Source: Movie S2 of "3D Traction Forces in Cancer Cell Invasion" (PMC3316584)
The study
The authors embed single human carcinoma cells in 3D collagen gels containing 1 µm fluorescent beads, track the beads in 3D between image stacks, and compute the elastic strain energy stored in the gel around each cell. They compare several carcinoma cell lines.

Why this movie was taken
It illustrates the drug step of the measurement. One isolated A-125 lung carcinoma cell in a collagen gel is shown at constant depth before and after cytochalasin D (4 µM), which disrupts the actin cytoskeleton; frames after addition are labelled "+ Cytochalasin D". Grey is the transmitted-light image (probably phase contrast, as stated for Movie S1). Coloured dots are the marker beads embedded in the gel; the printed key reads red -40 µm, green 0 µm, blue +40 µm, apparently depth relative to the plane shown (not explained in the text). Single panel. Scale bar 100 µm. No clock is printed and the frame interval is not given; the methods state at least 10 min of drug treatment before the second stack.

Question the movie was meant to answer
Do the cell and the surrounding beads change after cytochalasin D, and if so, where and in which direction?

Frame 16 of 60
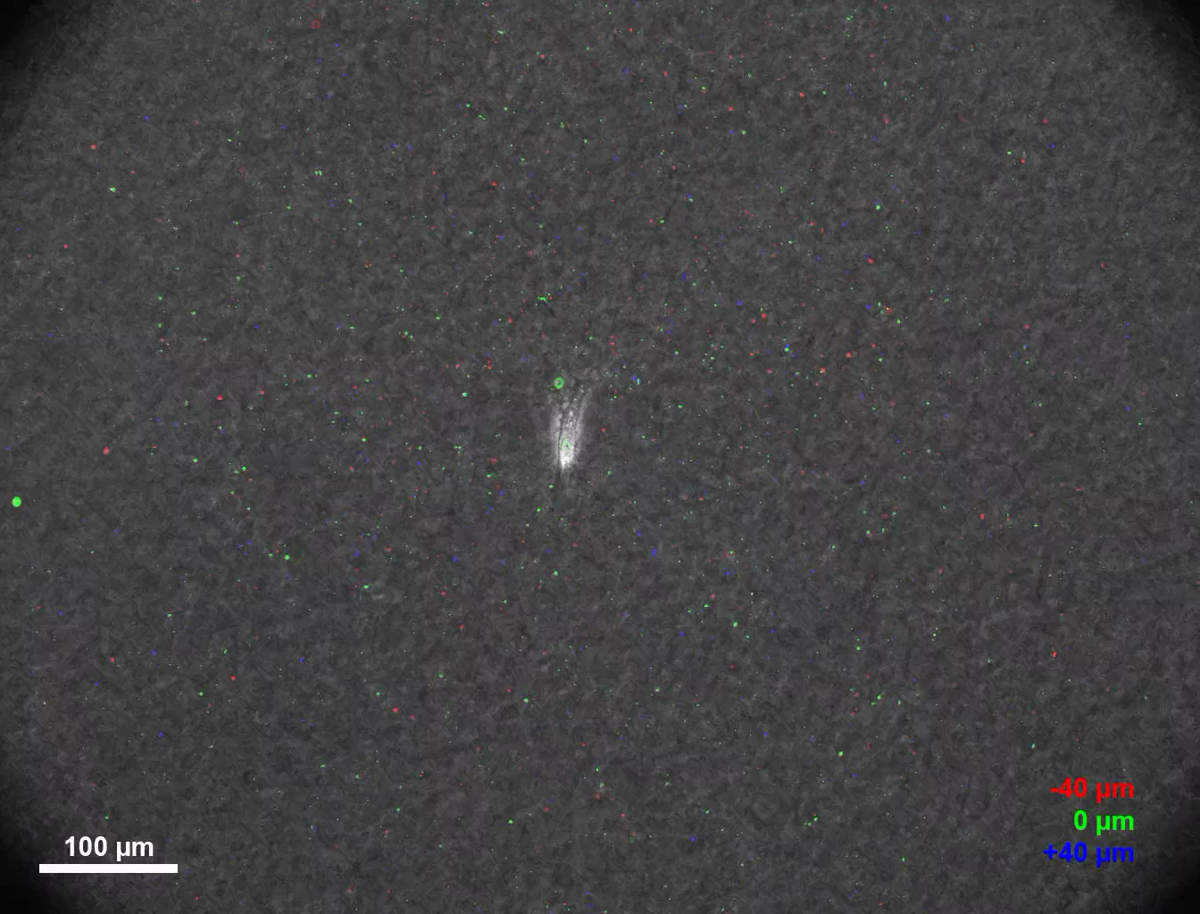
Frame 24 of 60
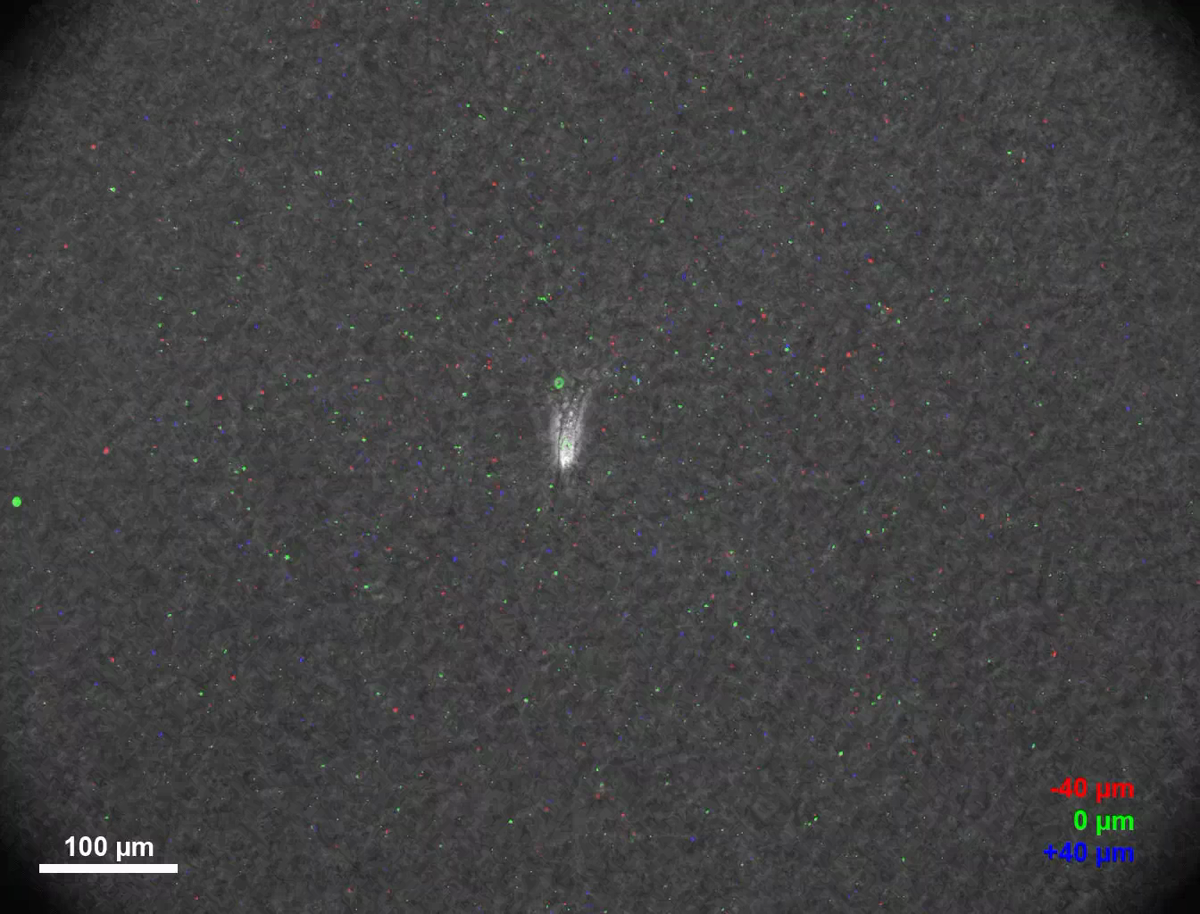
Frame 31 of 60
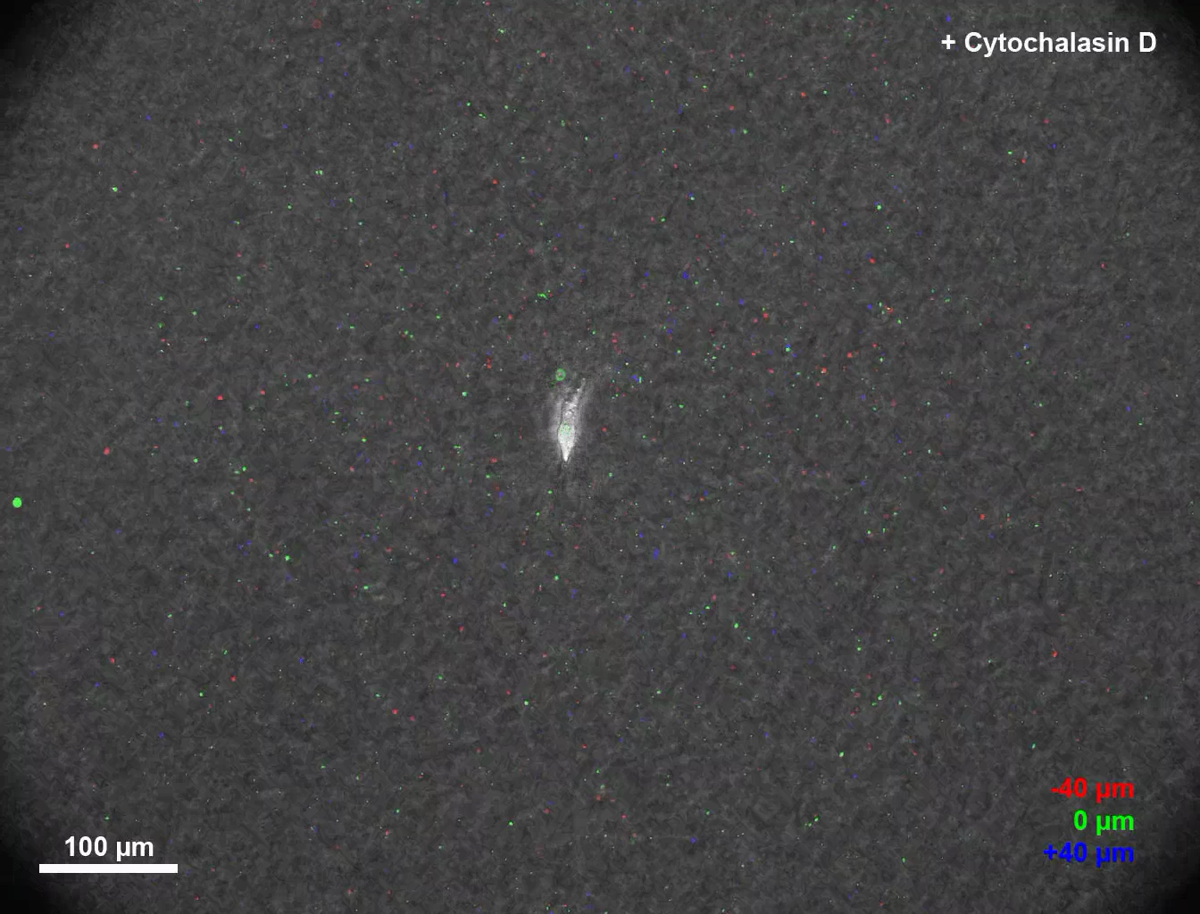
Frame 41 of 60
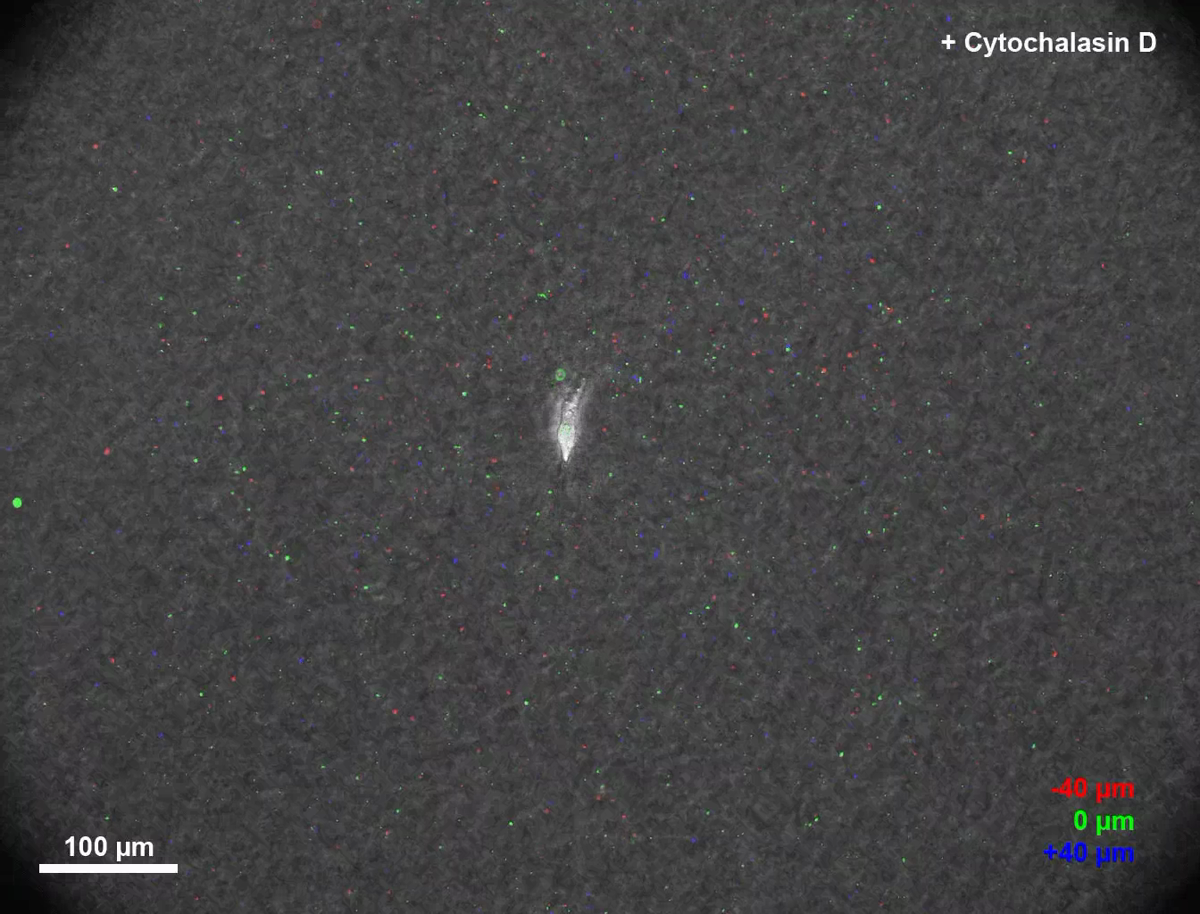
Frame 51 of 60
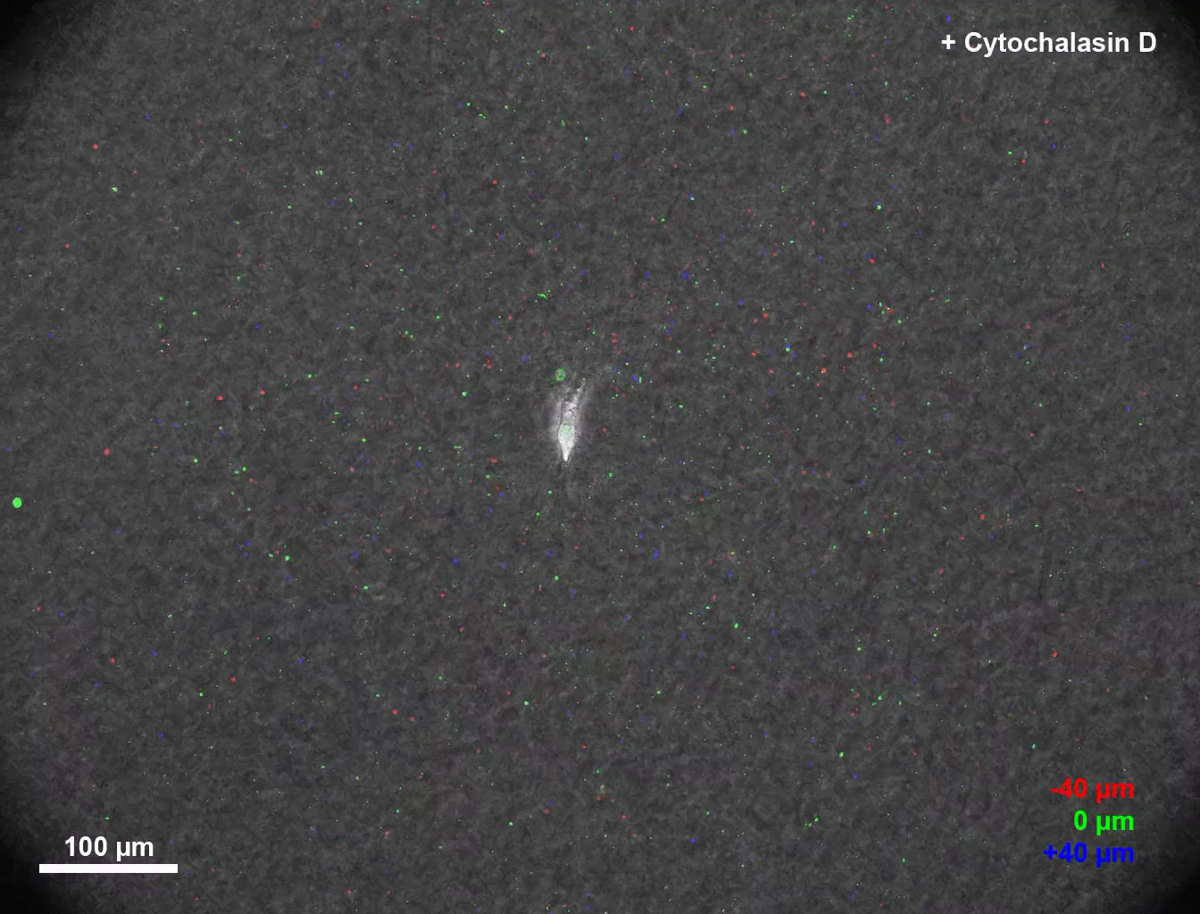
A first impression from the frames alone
The bright end draws in while the collagen beyond it recoils outward, so cell and matrix separate here but not at the fork. Seen: across the drug step the bright end tapers to a point and retreats about 6 µm toward the fork. Beads just beyond it move about 4 µm the other way, while the forked end moves outward about 5 µm with its gel. Known: loss of tension alone would let a firmly attached end follow the relaxing matrix, as the fork does. Inference: adhesion at the bright end probably failed or was weaker. The inward movement also needs a driving force, such as residual myosin contraction of a fragmented actin network, cortical tension or stored elastic tension. A drug used to define the force-free state may therefore trigger a local retraction. Since the bright end still carried load before treatment, its grip was probably lost during treatment and was not absent from the start. A spontaneous rear release between the two stacks is an alternative.

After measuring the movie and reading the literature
Drug-treated cell shifts as gel springs outward
In the one cell filmed, the collagen gel sprang outward at both ends after an actin-disrupting drug, while the visible cell body moved about 5 µm toward its forked end, so its bright end moved opposite to the gel beyond it.

What cannot be tested comes first. This is one cell in two pictures, without a membrane label, a vehicle control or a stack after the drug. Cause and mechanism stay inferred.

An elongated lung carcinoma cell pulls its collagen gel inward at both ends. After cytochalasin D the gel springs outward at both. Beads beyond the bright end move 3-4 µm away, beads ahead of the fork 3-4 µm the other way, and a region beside the cell not at all. The bright end does not follow its gel: its edge moves 4-6 µm toward the fork and sharpens to a point. The first reader saw this correctly.

Focus is not the cause. Movie S1 is a z-stack of the same cell before the drug. The background lies at the same depth in both pictures, and the apparent end moves about 1.3 µm with focus near this plane. A real tilt is harder to dismiss: the tip after the drug best resembles a slice 26 µm deeper, though the match is nearly flat and the lower half shows no such change.

The reader inferred that something must actively draw the end in. Matched against the stack, fork, upper half, lower half and tip all shift 5.8-6.6 µm toward the fork. The simplest account is that the fork held, its recoiling gel carried the body, and the bright end slipped. Three measurements go against this. The nearest fork-side beads move only 3.3-4.3 µm, less than the body; only a ring-shaped object of unknown nature moves 6 µm. An earlier registration gave a larger shift for the lower half than the upper, which would allow slight shortening. Internal granules could not be followed reliably. Residual contraction is therefore unnecessary but not excluded.

Separation is also unproven. The opposing bead is about 13 µm from the end, and texture just beneath the end barely moves. S1 shows a dark streak running about 30 µm onward from the end. If this is a tail, the true tip may still be attached; if an empty track, slip is likely.

The paper reports the gel's relaxation, and the figures opened do not show the end's movement. The nearest result is rear detachment with fibres relaxing away in untreated bladder cancer cells. What remains is a single drug-step example of a known kind. Membrane imaging of many cells during drug addition would show which end, if any, lets go.

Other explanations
1. Thin tail still attached, bright end only its base, about 17%. For: S1 slices 243-271 show a dark streak about 30 µm long beyond the bright end, continuous in the before still at x 557->553, broken after. Against: could be an empty track or a collagen bundle. Not excluded.
2. Active or stored-tension retraction (first reader), about 16%. For: end becomes pointed; lower-half shift sometimes exceeds upper. Against: matched regions shift alike. Not excluded.
3. Spontaneous migration or rear release between stacks, about 10%. For: at least 10 min interval, no vehicle control. Against: recoil at both poles.
4. Real tilt of the cell end, about 7%. For: after drug the tip best fits slice 271 versus 247 before, about 26 µm deeper. Against: the match is nearly flat (0.86-0.90) and the lower half best fits 247. Simple defocus contradicted.

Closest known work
Nearest: PMC9098560 (opened by keyword): untreated T24 bladder cancer cells; rear detaches and retracts while fibres relax away. Same geometry; differs in having no drug. What is left as new is only the one-ended version across a cytochalasin step, in one cell.
PMC3316584 (source): same gel recoil, cell end not described.
PMC6863396 (opened): rear retraction in 3D matrix depends on RhoA and actin contractility; cytochalasin D disrupts rear F-actin. Mildly against active retraction.
PMC4909212 (opened by keyword): MDA-MB-231 in collagen before/after cytochalasin D; end movement not mentioned in the passages read.

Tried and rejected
Defocus and stage drift: rejected. Time course: none, two stills. Strip and small-patch matching inside the cell: many shifts at the search limit or with close second matches, not relied on. Brightness centroid (about 10 µm shift) rejected because the cell brightened. Tail tracking: streak too faint to tell stretch from detachment. Dropped from the first draft: the statement that the force-free reference is not in doubt; outward recoil does not show complete release.

